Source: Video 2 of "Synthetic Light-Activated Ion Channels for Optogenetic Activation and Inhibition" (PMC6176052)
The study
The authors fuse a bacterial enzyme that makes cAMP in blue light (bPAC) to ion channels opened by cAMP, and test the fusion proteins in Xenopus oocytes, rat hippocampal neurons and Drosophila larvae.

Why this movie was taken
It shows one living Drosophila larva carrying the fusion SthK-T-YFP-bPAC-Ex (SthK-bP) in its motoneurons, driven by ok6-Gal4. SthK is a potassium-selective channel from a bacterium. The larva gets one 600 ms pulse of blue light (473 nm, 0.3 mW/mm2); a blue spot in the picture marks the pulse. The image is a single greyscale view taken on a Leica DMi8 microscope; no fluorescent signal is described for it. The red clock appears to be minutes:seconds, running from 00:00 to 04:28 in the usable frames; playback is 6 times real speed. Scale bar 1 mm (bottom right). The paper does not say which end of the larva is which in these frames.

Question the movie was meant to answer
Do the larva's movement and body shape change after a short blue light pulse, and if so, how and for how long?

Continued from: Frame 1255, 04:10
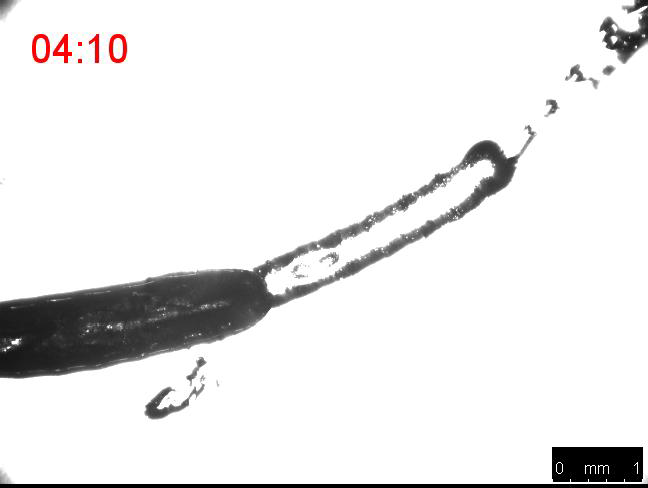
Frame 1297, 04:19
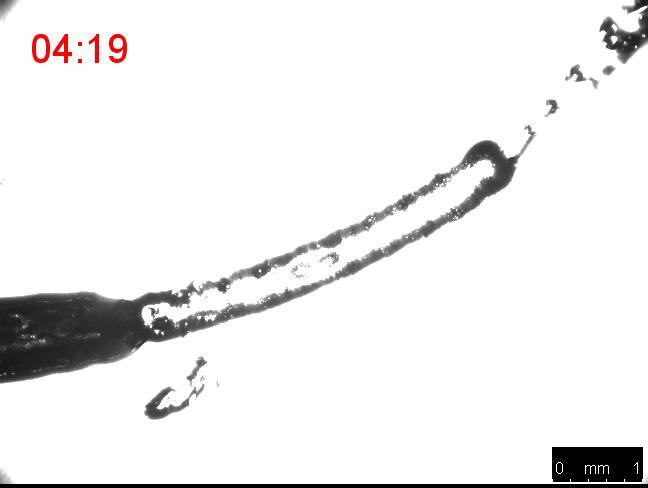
About 255 s after the pulse, the larva sustains forward travel, so its posterior body-wall muscles are probably receiving regular drive. The rear gains about 1.4 mm in 8–9 s with no slip-back. This is about three-fifths of the pre-pulse pace, so recovery has continued past the half reached after 04:06.

The rear moves in discrete steps of about 0.3 mm, near 04:11, 04:13, 04:15, 04:17 and 04:19, with short holds between them. One step every 2 s or so is still slower than the 1.3 s strides before the pulse, but each step is nearly as long as a pre-pulse stride, so what lags is mainly how often strides start. Residual cAMP and some open SthK channels would probably delay motoneurons in reaching threshold. The rounded tail turns angular, and by 04:19 it narrows behind a distinct shoulder. The last segments are probably being stretched as the trunk pulls against the sticky film, although their own contraction or a fluid meniscus could look similar.

The tail keeps moving even though it trails attached film, so adhesion no longer holds it. The head is out of view, so whole-body recovery cannot be confirmed.

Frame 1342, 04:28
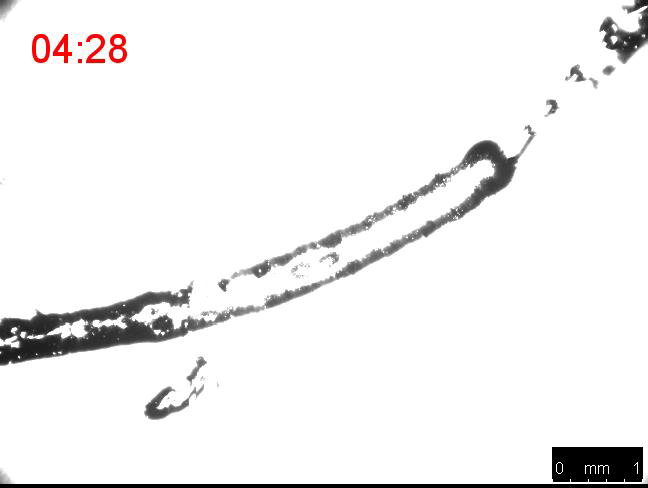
The larva crawls out of view about 265 s after the pulse, its posterior muscles still regularly driven. The rear gains about 1.4–1.5 mm in some 7 s without slipping back, so the pace, about 0.2 mm/s, is now roughly 70% of the pre-pulse rate. It still advances in steps about 2 s apart (04:21, 04:23), each somewhat longer than before, so stronger contractions probably add to the recovery.

The tail taper is longest at 04:21, then becomes short and blunt by 04:22 during a fast advance. This favours last segments that were stretched and then contracted, although a fluid meniscus may add to the shape. The track left behind is fairly straight, so the larva is no longer visibly losing effort to turning.

A 600 ms pulse thus stopped travel for about 200 s, and recovery was graded: head movements first, then rear steps, then sustained travel. Slow cAMP breakdown with gradual closing of SthK channels probably explains this, but cAMP was not measured and one larva without a light-only control cannot prove it. Full recovery is not shown.

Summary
A crawling larva depends on motoneurons firing in sequence, so that body-wall muscles contract in waves against pressurised body fluid. This larva strides normally until the blue pulse at 00:05. It finishes one head extension just after 00:06, and its rear then stays put until about 03:03. bPAC probably makes cAMP during the light, which opens SthK and holds motoneurons below threshold until the cAMP is broken down.

The body is left at about 4.6 mm, longer than the 4.4 mm of a full stride. Silencing deepens until even the head is still (00:47–01:00), then the front withdraws repeatedly from 01:07. Two broad contractions (02:40 and 02:52) bracket the first head sweep. The rear creeps from 03:03, stride-like cycles appear by 03:48, and travel reaches half the original pace after 04:06 and about 70% by 04:26. cAMP and muscle activity were not measured, and I never followed a complete wave along the trunk.

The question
The movie answers clearly for movement and partly for body shape. Crawling stops within 1–2 s of the pulse, net travel is nearly absent for about 190–200 s, and recovery is graded (03:18 to 04:28). The return to full speed is not seen.

The larva lengthens by about 0.2 mm beyond its stride maximum (00:07) and stays near 4.6 mm for most of the first minute, as expected if muscle tone falls. Later front-end movements swing length between about 3.7 and 4.8 mm. In the paper's companion movies, an OLF-bP larva shortens under blue light of the same wavelength and intensity, so lengthening is not a general response to light, and a group of SthK-bP larvae lies almost still for minutes after a stronger pulse. Proof still needs light-only and bPAC-only controls.

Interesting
1. The head falls silent only briefly (00:47–01:00) and moves again two minutes before the rear (01:07 against 03:03). Anterior motoneurons may escape inhibition earlier through lower expression or stronger input. The pattern is clear here, the cause uncertain. Compare YFP across segments and record from anterior and posterior motor nerves after a pulse.

2. The late rhythm speeds up: head withdrawals about 12 s apart (02:28–03:17), then 6 s (03:24–03:43) and 4 s (03:47–04:00), then rear steps every 2 s (04:11–04:23), against about 1.3 s before the pulse. Falling cAMP may set this. An early burst (01:20–01:30) was already at 3–4 s, so head rhythm alone is not a cAMP gauge. I am fairly sure of the trend and unsure of the cause. Image a cAMP sensor while varying pulse length, and inhibit phosphodiesterase to see whether recovery slows.

3. A fluid film outlines the resting place and track (03:48, 04:28), whereas the earlier track is scattered droplets. Pooled surface fluid may add drag and prolong the apparent arrest, though oral or gut fluid is possible. I have low confidence. Repeat on wetter and drier surfaces, and in dye-fed larvae.

